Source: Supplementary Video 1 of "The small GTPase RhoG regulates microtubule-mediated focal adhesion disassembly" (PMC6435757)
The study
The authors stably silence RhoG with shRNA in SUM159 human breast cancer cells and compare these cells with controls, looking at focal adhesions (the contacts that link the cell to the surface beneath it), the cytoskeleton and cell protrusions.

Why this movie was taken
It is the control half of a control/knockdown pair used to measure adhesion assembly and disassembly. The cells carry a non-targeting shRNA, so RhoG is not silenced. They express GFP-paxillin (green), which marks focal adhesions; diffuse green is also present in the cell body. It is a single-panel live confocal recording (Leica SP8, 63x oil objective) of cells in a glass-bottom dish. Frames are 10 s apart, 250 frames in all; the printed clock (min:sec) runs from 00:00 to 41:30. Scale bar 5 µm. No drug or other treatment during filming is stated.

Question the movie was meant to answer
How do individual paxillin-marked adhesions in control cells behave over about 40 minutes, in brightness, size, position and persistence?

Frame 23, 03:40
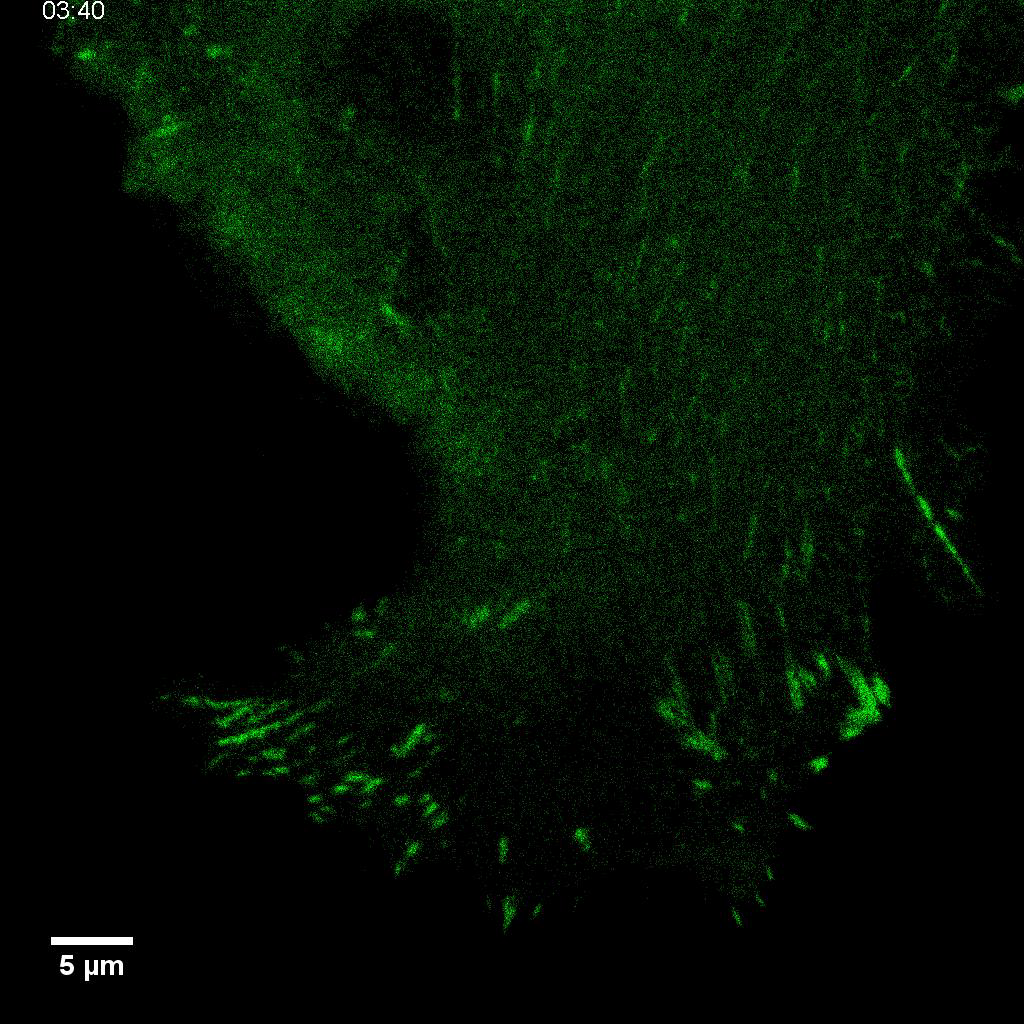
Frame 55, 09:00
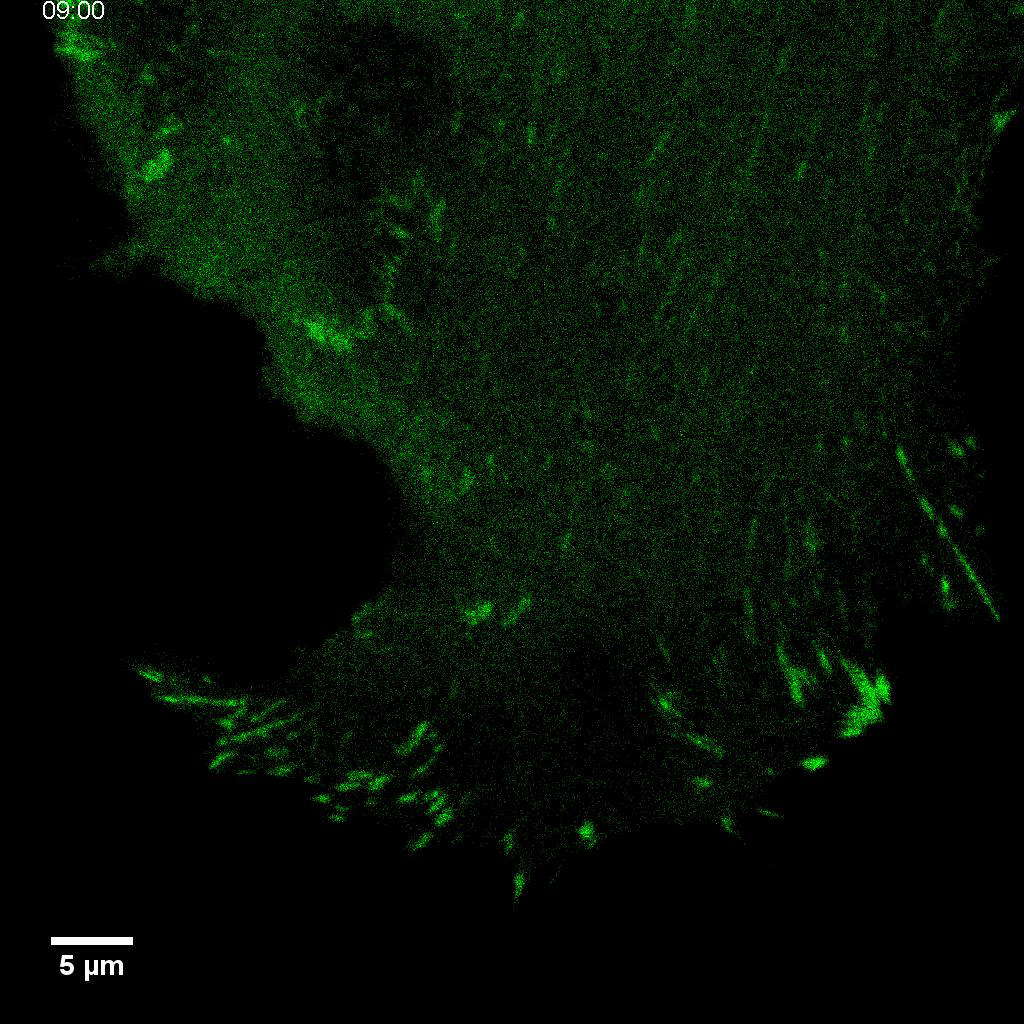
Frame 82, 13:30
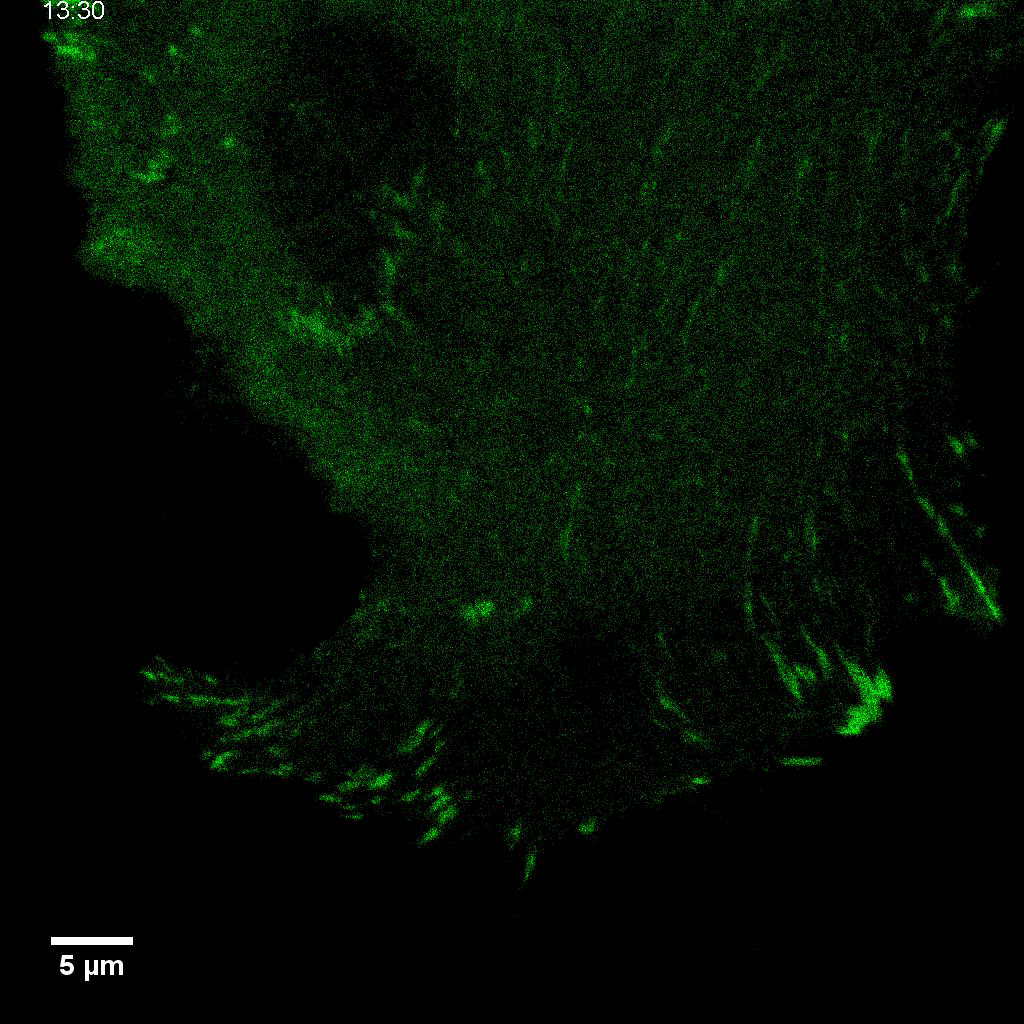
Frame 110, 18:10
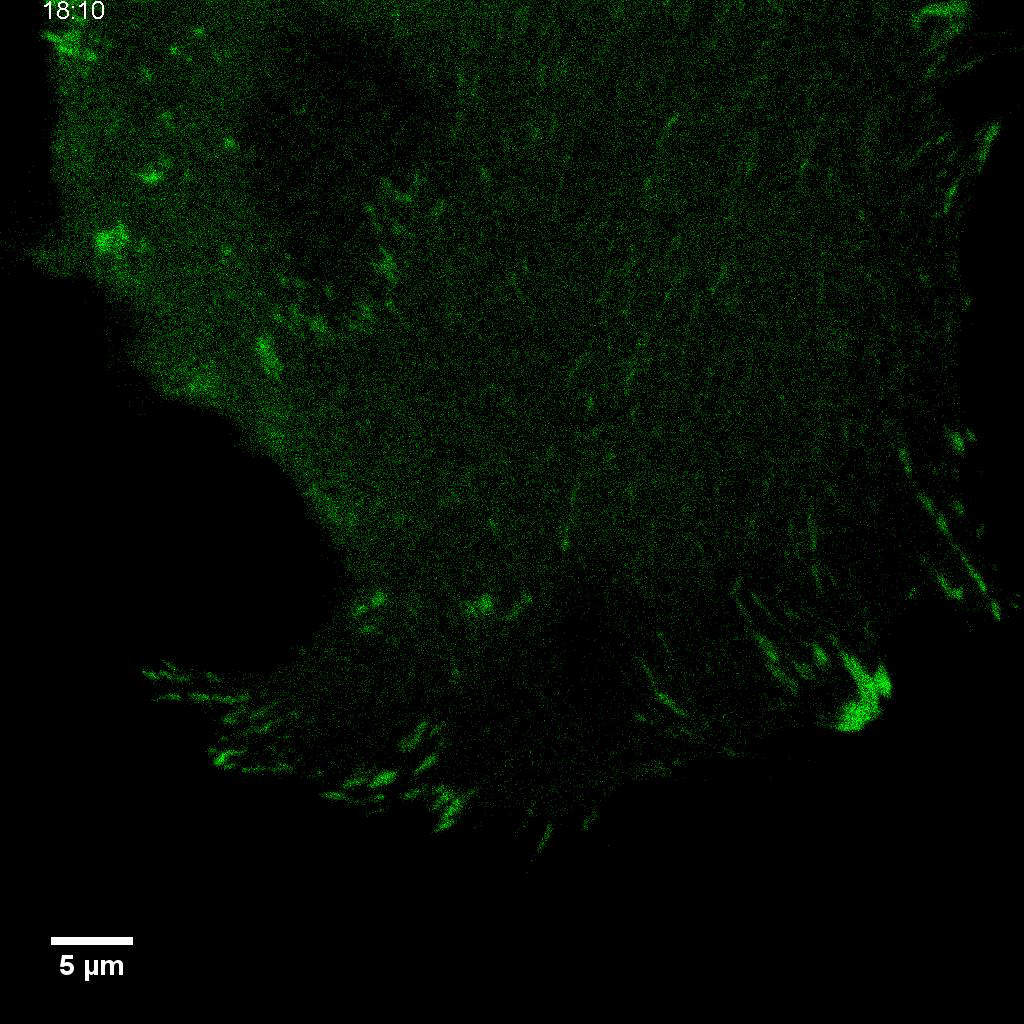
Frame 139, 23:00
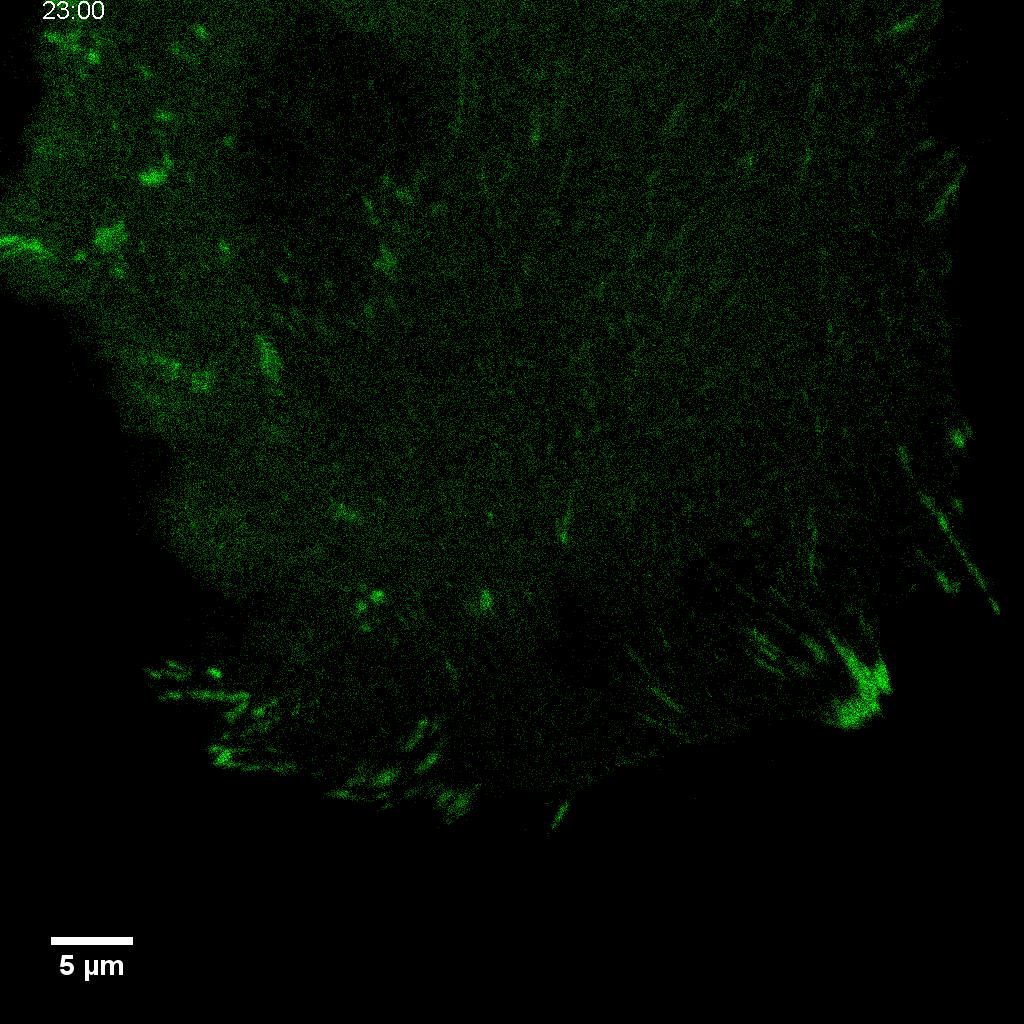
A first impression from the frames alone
Thin spikes twice mark where the next large plaque will form. Seen: a narrow projection extends from the flank at about 08:10-09:20. The same place then fills as a blunt lobe, holds a diffuse paxillin patch (about 11:50-13:30) and becomes a compact plaque by about 15:20. A second spike appears about 5 µm farther out at 17:40-18:50. It broadens, and paxillin gathers along it into a bright multi-stranded streak by about 22:30-23:00. Both plaques lie almost where the spike or its base had been. Established: filopodial shaft adhesions can seed focal adhesions in other cells. Inference: the flank may step forward from spike to lobe to patch to plaque, with the spike choosing the site. The notes describe these parts separately, not as one repeated sequence. There are only two events, so chance is possible.

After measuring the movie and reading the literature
Cell spikes sometimes precede new adhesion sites
In one control cancer cell, two short edge spikes were each followed within minutes by a large attachment site on or about a micrometre from the spike, but 8 of 13 spikes were not, and spikes turning into attachments is already known from other cells.

A migrating cell extends small projections, fills in behind them with a flat sheet and attaches that sheet to the glass. The first reader proposed that, in this control cell, two thin spikes each marked where the next large paxillin plaque would form.

What would prove site choice is missing: actin or myosin-X is not labelled and filopodia were not suppressed. The fairest test available, leaving out the two chosen events, does not support a general rule: three of eleven remaining spikes met a later large plaque where 1.4 were expected (p=0.13).

The two sequences themselves are real. Near frames 46-60 a short projection appears, gives way to a blunt lobe, and a diffuse patch in the lobe condenses into a plaque about four times as bright as nearby cytoplasm by frame 118. From about frame 108 a second projection leaves the same flank and a streaky adhesion grows along it to similar brightness. There are no repeated frames and little drift.

The spatial match is good once, not twice. The second streak lies along its spike, although the image border cuts it. The first spike moved as it extended, and only 13-16% of the mature plaque lies in the area it swept. That plaque formed beside it. Faint detached signal at frame 46 suggests an edge coming down into focus.

Across all 13 flank spikes, five met a later large plaque, against 1.7 for shapes slid along the edge (p=0.012); this falls to p=0.16-0.23 under some settings. Backwards, eight of nine large plaques had a spike within a micrometre, but 5.5 would by edge depth alone. A blunt projection also led to a plaque. Among three other cells, one knockdown cell shows an excess, 10 of 47, but from seven distinct plaques; merged, it is 7 of 20 (p=0.015) and p=0.06 on advancing edge. The second control cell has no significant excess on advancing edge (15 of 123) and the other knockdown cell none (6 of 137). With one cell per movie, nothing can be said about RhoG.

The paper measures adhesion lifetimes and protrusion size separately and does not discuss spikes. The nearest work shows paxillin clusters in stable filopodia becoming focal adhesions as the lamellipodium arrives; the same order is proposed in breast cancer cells, with similar growth in fibroblasts.

I judge the observation partly confirmed, site choice only partly supported, and the biology already known. What is seen is order and position in one cell; cause and filopodial identity are untested.

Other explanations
1. Spike and plaque both follow from a locally active edge and the spike selects nothing. For: a plaque at (198,384) arose from a blunt lobe; 5.5 of 9 plaques would lie within 1 µm of a spike by edge depth alone; SV3 and SV2 show no significant excess on advancing edge; SV4 advancing-edge excess falls to p=0.06 after merging. Against: main-movie excess on advancing edge, 5 of 13 vs 1.8, p=0.014. Not excluded; about 45% for event 1 and 20% for event 2 (compatible with the best explanation, which does not require site selection).
2. Chance from two chosen events. For: picked after viewing; the remaining 3 of 11 is not significant. Against: SV4 in the same direction, 7 of 20 merged, p=0.015. About 25%.
3. Focus effect: the 'spike' is the first part of a lobe or ruffle to enter the confocal plane. For: detached faint signal at f46, faint halo at f1-10. Against: the spike then extends and is retained. Contributes to event 1 at about 40%; does not explain the plaque.
4. Drift, repeated frames or display scaling. Against; ratios to local cytoplasm remove bleaching. Under 3%.

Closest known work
PMC6345628 (opened), nearest: live paxillin in U2OS cells; in stable filopodia paxillin appears at the tip, clusters in the shaft, and on lamellipodium advance gives focal adhesions; unstable filopodia lack paxillin. Same order as event 2; differs in cell type and myosin-X overexpression.
PMC5146291 (opened): MDA-MB-231 breast cancer cells; adhesions started at filopodium tips and shafts precede mature focal adhesions as the membrane advances. Same idea in breast cancer; followed with talin-1 and MYO10.
PMC4167701 (opened): fibroblast filopodia tip, shaft and base adhesions grow as the lamellipodium advances and pauses; cites earlier paxillin observations in fish fibroblasts. Integrin marker, spreading cells.
PMC5651867 (opening of abstract only): reverse order, adhesion proteins gather before myosin-X filopodia.
Left as new: only SUM159 cells, and one plaque (1 event) that formed mostly beside the spike path, in a blunt lobe.

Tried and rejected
'Spike marks the exact site' for event 1: rejected (13-16% overlap). 'Only spikes do this': rejected (blunt-lobe case; 8 of 13 spikes without a large plaque). 'Spikes generally predict plaques': not established (3 of 11 after leaving out the chosen events; no excess in SV2; SV4 weaker after merging). Drift and repeated frames: rejected. First SV3 run returned nothing and was repeated on fewer frames. SV4 rerun at another threshold was cut off before its summary and is not used as a statistic.

